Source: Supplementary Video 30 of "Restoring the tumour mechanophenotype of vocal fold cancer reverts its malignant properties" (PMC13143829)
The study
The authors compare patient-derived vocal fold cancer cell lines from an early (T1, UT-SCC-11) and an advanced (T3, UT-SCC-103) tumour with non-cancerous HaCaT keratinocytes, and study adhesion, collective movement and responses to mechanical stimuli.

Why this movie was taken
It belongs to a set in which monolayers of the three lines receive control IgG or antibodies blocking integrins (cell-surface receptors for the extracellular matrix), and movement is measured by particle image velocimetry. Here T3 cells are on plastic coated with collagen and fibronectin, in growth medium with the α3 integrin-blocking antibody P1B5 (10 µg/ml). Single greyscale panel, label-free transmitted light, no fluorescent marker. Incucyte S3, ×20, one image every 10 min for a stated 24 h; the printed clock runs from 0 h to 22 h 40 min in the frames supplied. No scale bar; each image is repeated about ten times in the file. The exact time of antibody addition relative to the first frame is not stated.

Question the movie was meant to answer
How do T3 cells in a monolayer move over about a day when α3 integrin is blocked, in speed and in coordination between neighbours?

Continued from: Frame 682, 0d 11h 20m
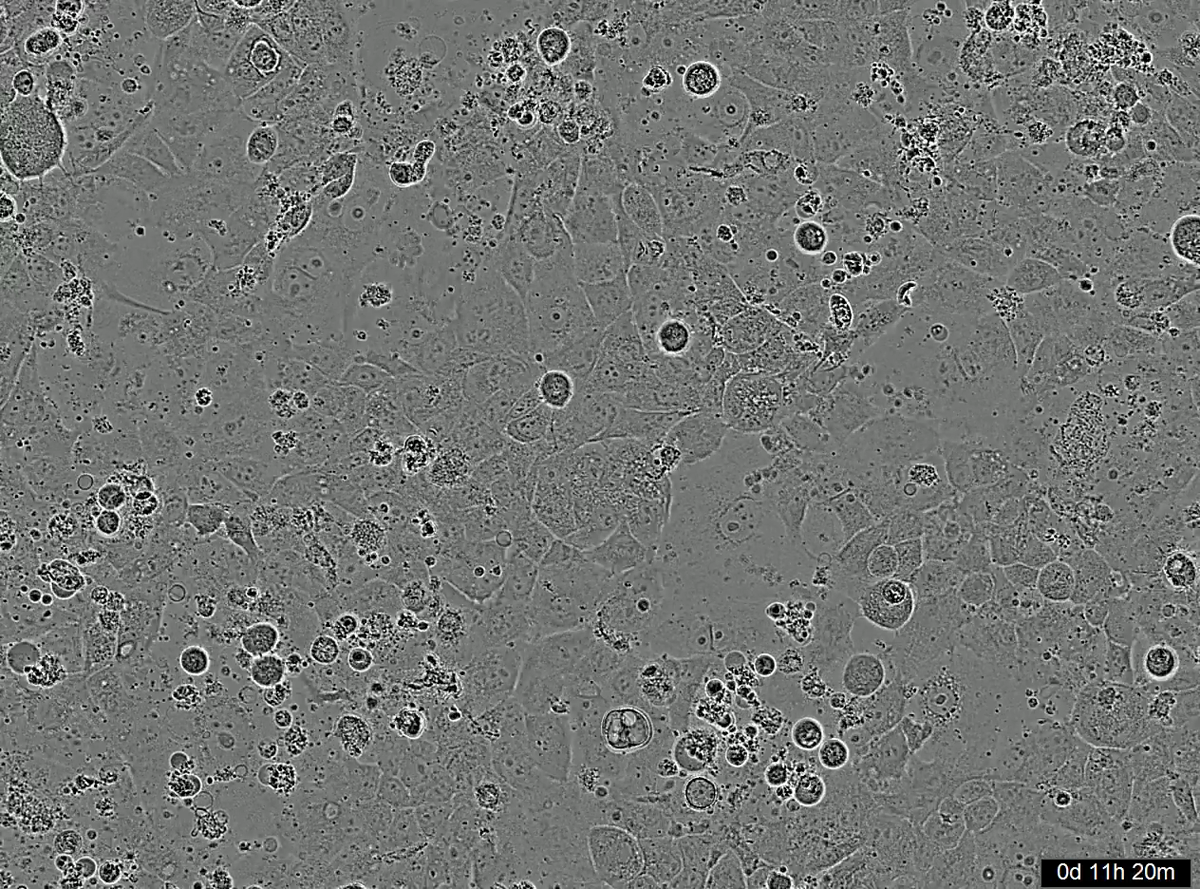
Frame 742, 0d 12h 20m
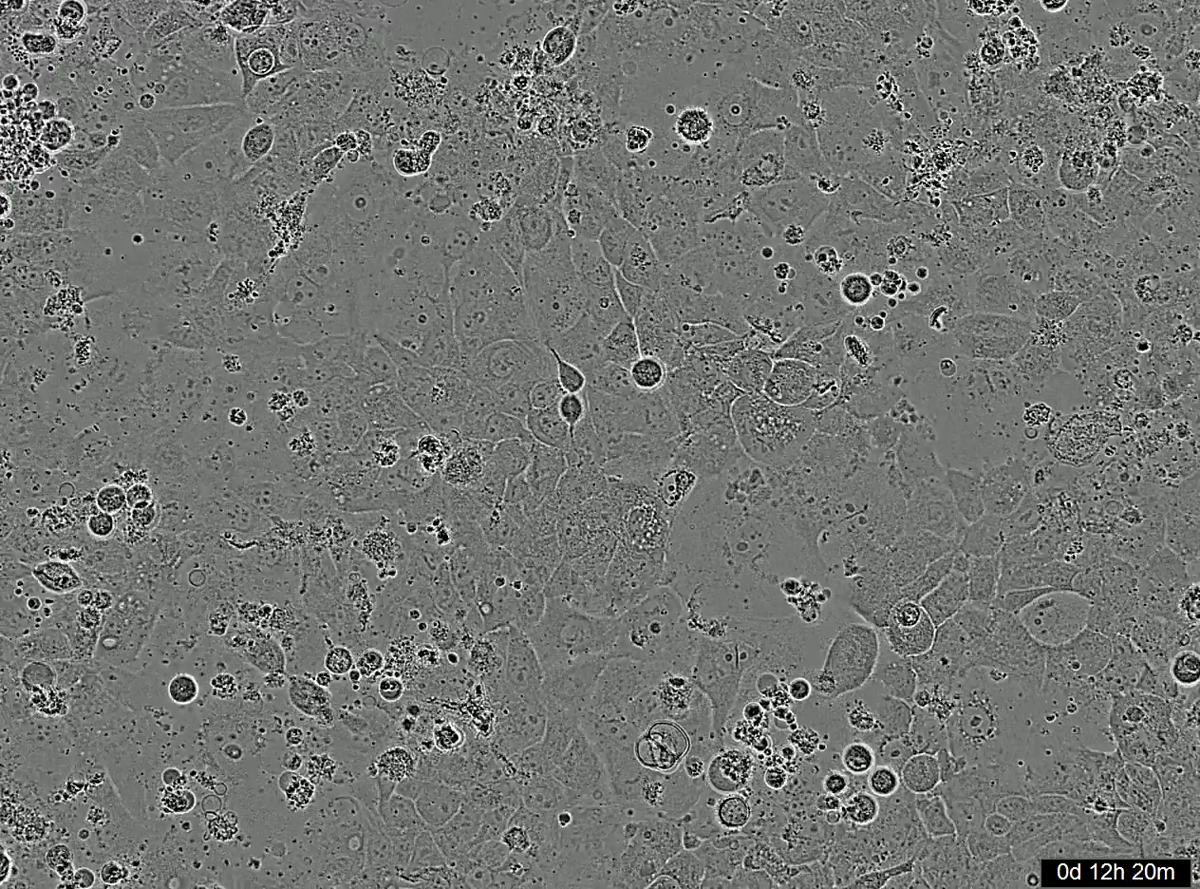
The T3 cells finish another mitosis under presumed α3 blockade, and the daughters stay tethered as they part. The central rounded cell remains spherical until 12h, is split into two by 12h 10 min, and forms opposed teardrops by 12h 20 min. Their thin tails are probably retraction fibres, which in other cells mark surviving matrix contacts and guide respreading (PMC7614879). A neighbouring sphere trails a similar long strand, but it has been round since the start of the movie, so it is weakly attached or no longer viable rather than mitotic. At lower left, the earlier daughters flatten, mostly by 11h 40 min.

The giant cell at the upper-left border corrects my suggestion of mitosis: refractile until 12h, it gives way within 10 minutes to a blebby, granular cluster, probably death of unknown cause. On the right, one flat cell draws into an oval from 11h 50 min, so contraction continues.

The broadest shared movement so far carries rounded cells across the right and lower centre rightward and down, by about a diameter or more within the hour. Those at the far left barely move and a central one goes the other way, so coordination is regional.

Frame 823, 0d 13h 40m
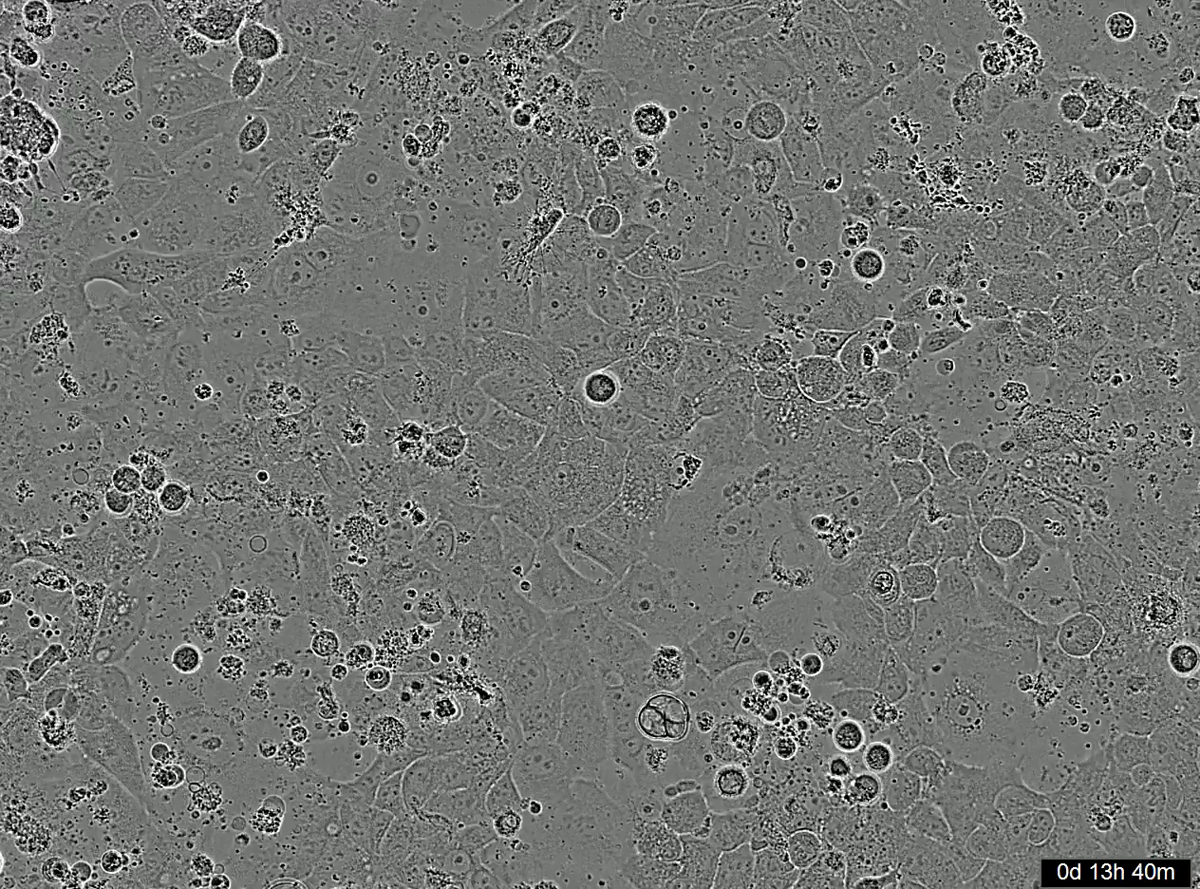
The T3 cells again regain matrix grip after division: the central daughters stretch into tapered cells by 12h 30–12h 40 min and flatten by 13h, their retraction-fibre-like tails disappearing as they spread. Beside the large thin cell, a broad oval cell draws into a teardrop with one tail by 12h 40 min, then is replaced by flat cytoplasm by 13h, so its contraction probably did not mark mitosis or death. The strand-bearing neighbour stays spherical, loses its tether by 13h and drifts left; a body that has never spread or divided since the start is more likely weakly attached or dying than in mitosis, so its path reports transport by the sheet more than crawling.

Contraction now extends across the right-hand sheet, where several cells become rounded by 13h 40 min. Near the left margin, a smooth concave gap opens after 13h 20 min, suggesting tension at a retracting edge.

Rounded bodies across the lower sheet shift upward, from about 13h in the lower right and centre and after 13h 20 min in the lower left, while the right edge hardly moves: a broader regional coordination that spreads with a delay. The thin cell's nucleus moves less, so some bodies may be sliding over the sheet.

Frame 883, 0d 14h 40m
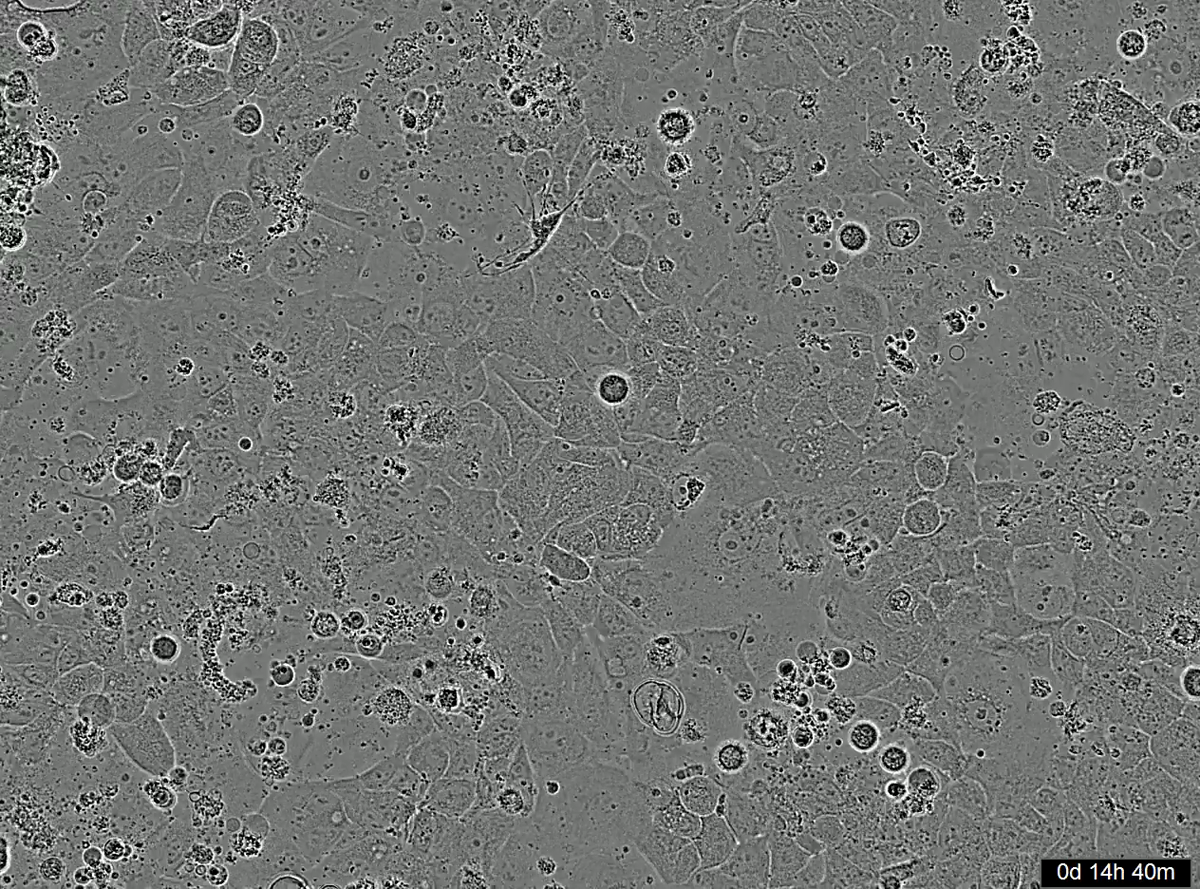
The T3 cells on the right mostly respread after their shared contraction, so that phase was brief. Two of the large rounded cells there flatten, and one is replaced by 13h 50 min by a smooth scalloped gap that remains through 14h 30 min, then gives way to what looks like a thin polygonal cell.

The cell bordering the concave gap near the left margin supports the tension reading: it shortens into a spindle by 14h 10 min, forms two compact bodies in tandem by 14h 20 min and loses its sharp outline by 14h 40 min. This could be division without full rounding, though contraction of two neighbours also fits. A lower-left flat cell draws into a tapered oval.

Scattered granules at lower left gather into an arc after 14h 20 min, probably swept together by a contracting cell beneath, although a cell breaking down could contribute.

The earlier upward drift does not persist: rounded cells move up, down or sideways depending on their neighbourhood, so coordination is again local.

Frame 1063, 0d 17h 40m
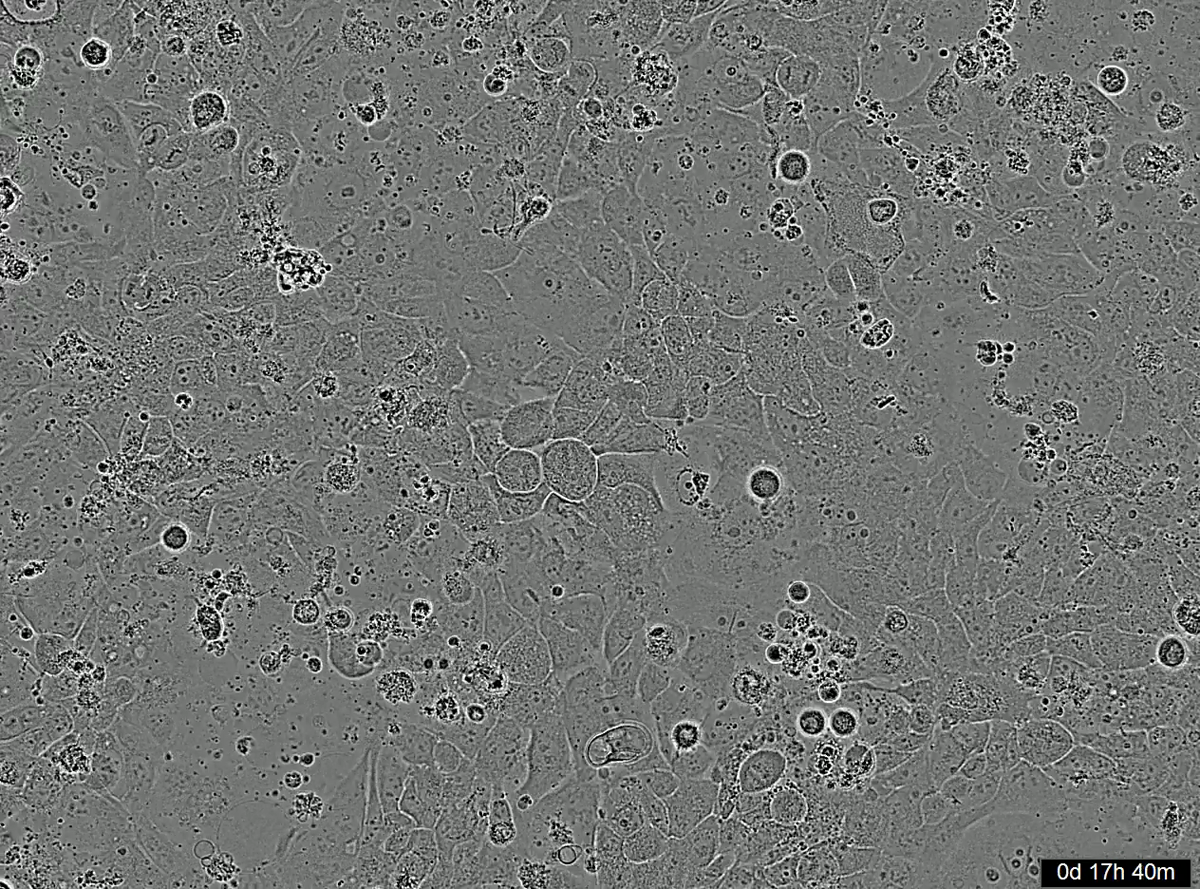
Rounding that lasts the whole movie in the T3 sheet marks weak attachment or lost viability, not mitosis. The central sphere, round and undivided since the start, travels about five diameters, first right and down until 15h 30 min, then down, then right again after 16h 10 min. Such changes of heading fit a body carried by whichever cells lie beneath it.

Below the debris near the upper-left region, a flat cell draws into a taut polygon with concave edges by 15h 40 min, then becomes a blebbing cluster between 16h 10 and 16h 40 min. This is probably apoptosis after contraction, cause unknown. A sphere in the upper centre becomes granular in the same half-hour, suggesting another death.

Contraction also persists among living cells: adjoining central cells thicken into sharply outlined rounded bodies after 16h 40 min, and remain so.

At lower right, several rounded cells and the vacuolated cell move left, many mostly after 16h 40 min, while a lower-left sphere, also round since the start, rises about three diameters, largely by 15h 40 min. Motility thus survives presumed α3 blockade, but coordination remains regional and asynchronous.

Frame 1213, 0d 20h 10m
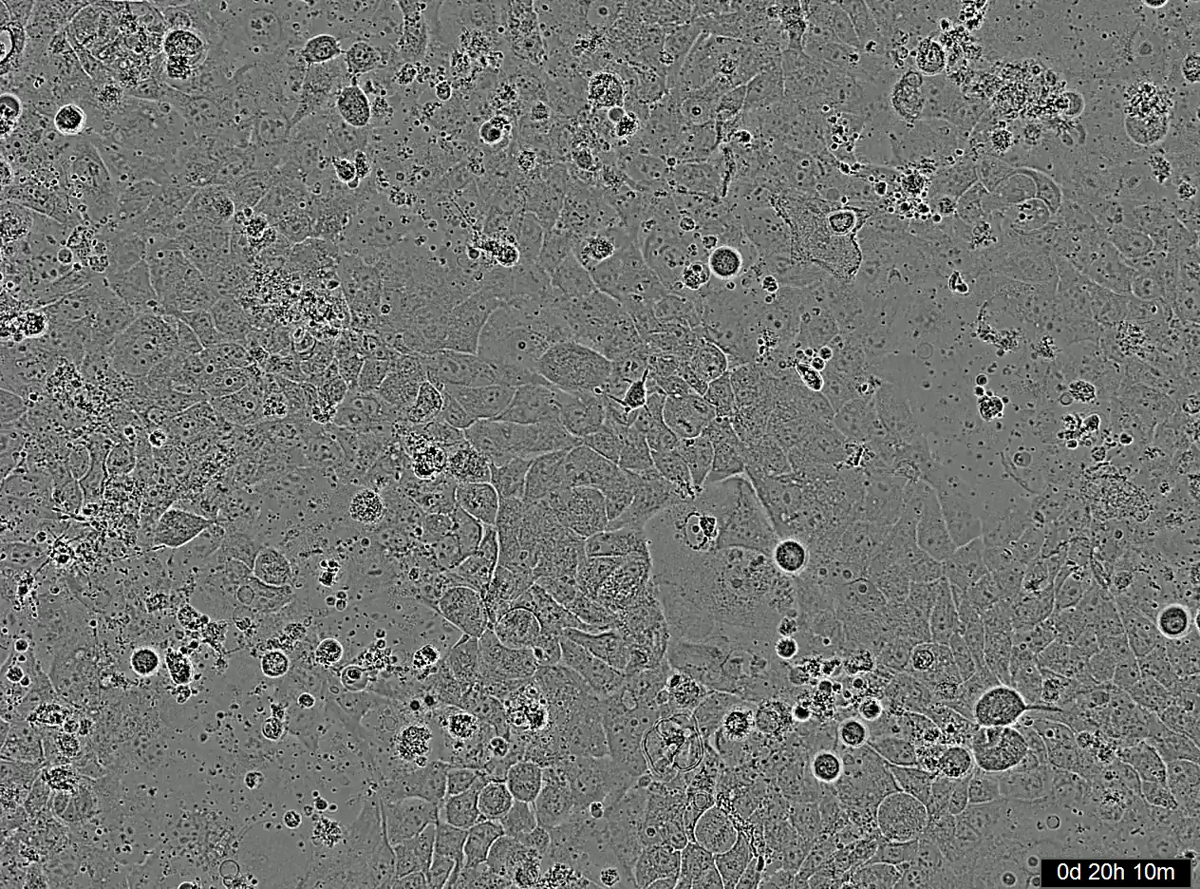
The T3 cells again reverse most of their central contraction: the adjoining rounded cells that had seemed persistent at 17h 40 min soften and flatten, mostly by 18h 50 min. Contraction shifts elsewhere. At lower right, a flat cell draws into a teardrop by 18h 30 min and keeps its tail through 20h 10 min, so one attachment outlasts the rest. A second large rounded cell appears beside it after 19h 40 min; division is possible, but its size also fits a contracting neighbour. Around the central sphere, a very thin area gains straight, taut borders, suggesting its neighbours are pulling on it.

Upper left, the blebbing cluster disperses into fine granules between 18h 30 and 19h 20 min, probably late breakdown of the dead cell.

The lower-left sphere falls about four diameters, mostly between 18h 50 and 19h 40 min, reversing its earlier rise. The still undivided central sphere drifts down two diameters, while an upper-left one rises. Motility survives presumed α3 blockade, without persistent shared direction.

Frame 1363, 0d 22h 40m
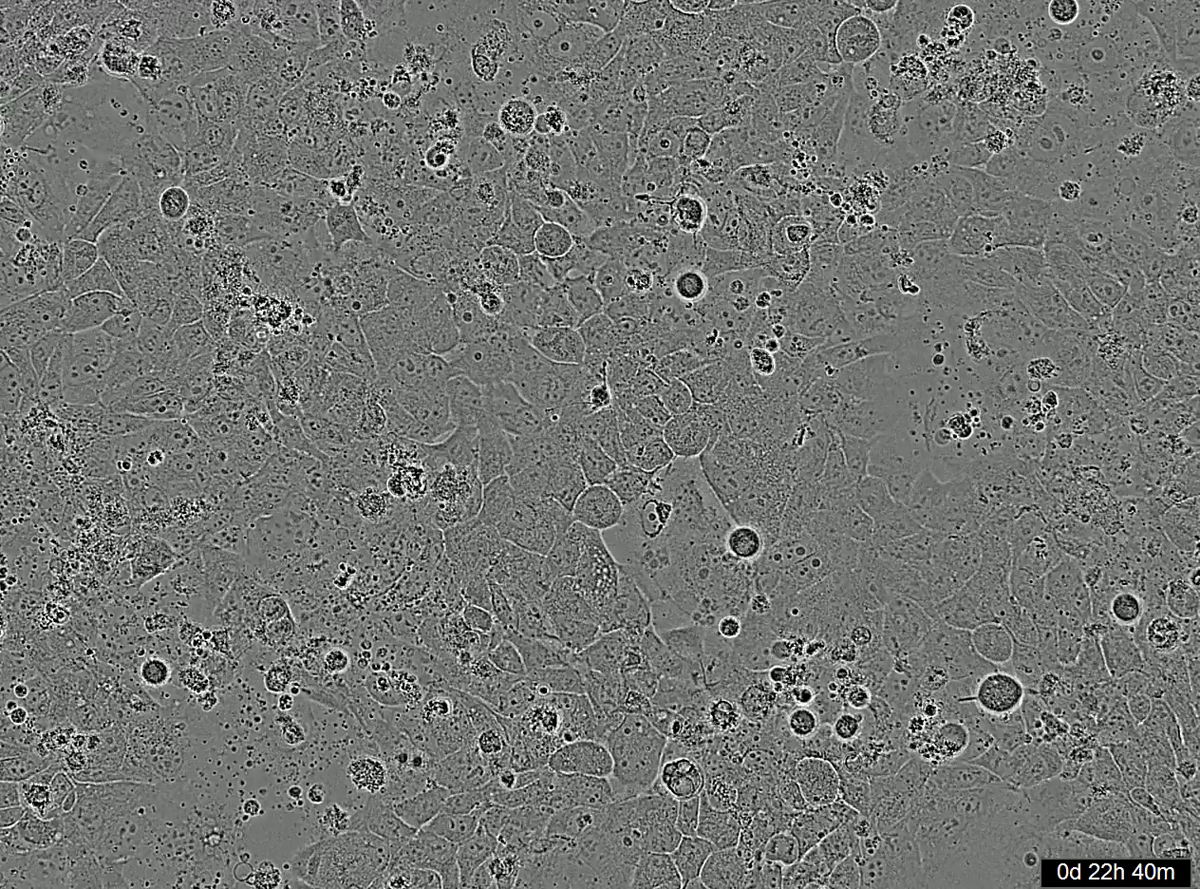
The T3 cells are still contracting, dividing and moving at the end of the record. In the lower-left region, a flat-sided, pointed cell at 20h 10 min is two small, touching round daughters by 20h 40 min, which flatten by 21h 20 min. Below the large thin area, a spindle cell rounds by 21h and two smaller bodies occupy its place by 21h 50 min, probably daughters that then flatten.

At lower right, the second large rounded cell disappears from beside the tailed one by 21h and thin, spread cytoplasm takes its place, which favours a contracting neighbour over division. The tailed cell stays round but gains an opposite strand by 21h 20 min, and the original one is faint by 22h 40 min. Opposed strands suggest retraction fibres on surviving matrix contacts; prolonged mitosis is possible, but no division of this cell is seen.

The never-spread central sphere moves left by over a diameter, mostly between 21h and 21h 50 min, as the thin area and many rounded cells in the right half also shift left; lower-left cells move less. Rounded cells at lower right then swing back rightward, so even this regional flow is brief. Motility persists under presumed α3 blockade, probably through other integrins; only the IgG comparison can show what blockade changed.

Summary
The T3 cells form a sheet in which matrix grip, actomyosin contraction and junctional tension compete. Under presumed α3 blockade they divided throughout. A metaphase-like plate at 1h 40 min, two plates at 2h and flat daughters by 2h 20 min give the clearest case; others followed among the lower-left debris (2h 40 min), at the border of the bare area (3h 40 min), at lower left (11h 20 min), centrally (12h 10 min) and at lower left again (20h 40 min). Daughters usually respread within 20–60 minutes, so grip was quickly rebuilt. Other cells contracted and respread without dividing, and tension tore the lower-left sheet around 8h 30 min, which healed within an hour.

The sheet also filled free space from the outset. The bare area fell to about 72% of its first size at 1h 10 min, 57% at 4h, 40% at 6h, 33% at 7h 50 min and 14% at 12h 20 min, with pauses when its border cells rounded. A second gap at upper right opened after 1h, was largest near 5h 20 min and closed by about 9h. Some cells blebbed and broke up, from unknown causes.

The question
This movie answers the question partly. T3 cells stayed motile all day, in uneven bursts. Rounded bodies riding on the sheet shifted by a median of about 0.6 of a diameter per hour. Their movements correlated well within about two diameters (about 0.6), weakly by four to seven, and hardly at all beyond seven to eleven; direction changed, and no persistent sheet-wide flow appeared. The same measurement in the companion IgG movie of T3 cells gives about 0.7 of a diameter per hour and a similar or slightly longer correlation range, so no large effect of blockade is evident. This rests on one field each. Many bodies, including the far-travelling central sphere, stayed round all day and were probably carried, so they report transport rather than crawling speed. Whether P1B5 engaged α3 effectively is not shown.

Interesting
First, free space was closed gradually, partly by very thin cells, such as the one whose nucleus reveals that the smooth lower-central area is covered. Closure stalled when border cells contracted or divided. Other integrins could supply this advance: keratinocytes hold deposited laminin through α6β4 as well as α3β1 (PMC3341393). Closure is certain, its adhesion receptor is not. Laminin-332 staining and matched gaps under IgG, α3, α6 and combined block would test this.

Second, one cell rounded with a smaller body inside it and was replaced at 5h by several cells around that body. Cell-in-cell structures can disturb division (PMC9816111) and might feed the giant cells seen here. Overlap is possible, so confidence is moderate for the enclosure and low for its consequence. Nuclear and membrane labels with confocal imaging would resolve it.

Third, rounding had three fates: division, respreading without division (the central group, 16h 40 to 18h 50 min), and spheres that never spread. Partial loss of adhesion alone can trigger contractile rounding in interphase cells (PMC10165398), so weakened grip might raise the second class. Scoring fates with cell-cycle and paxillin reporters against IgG would test this.

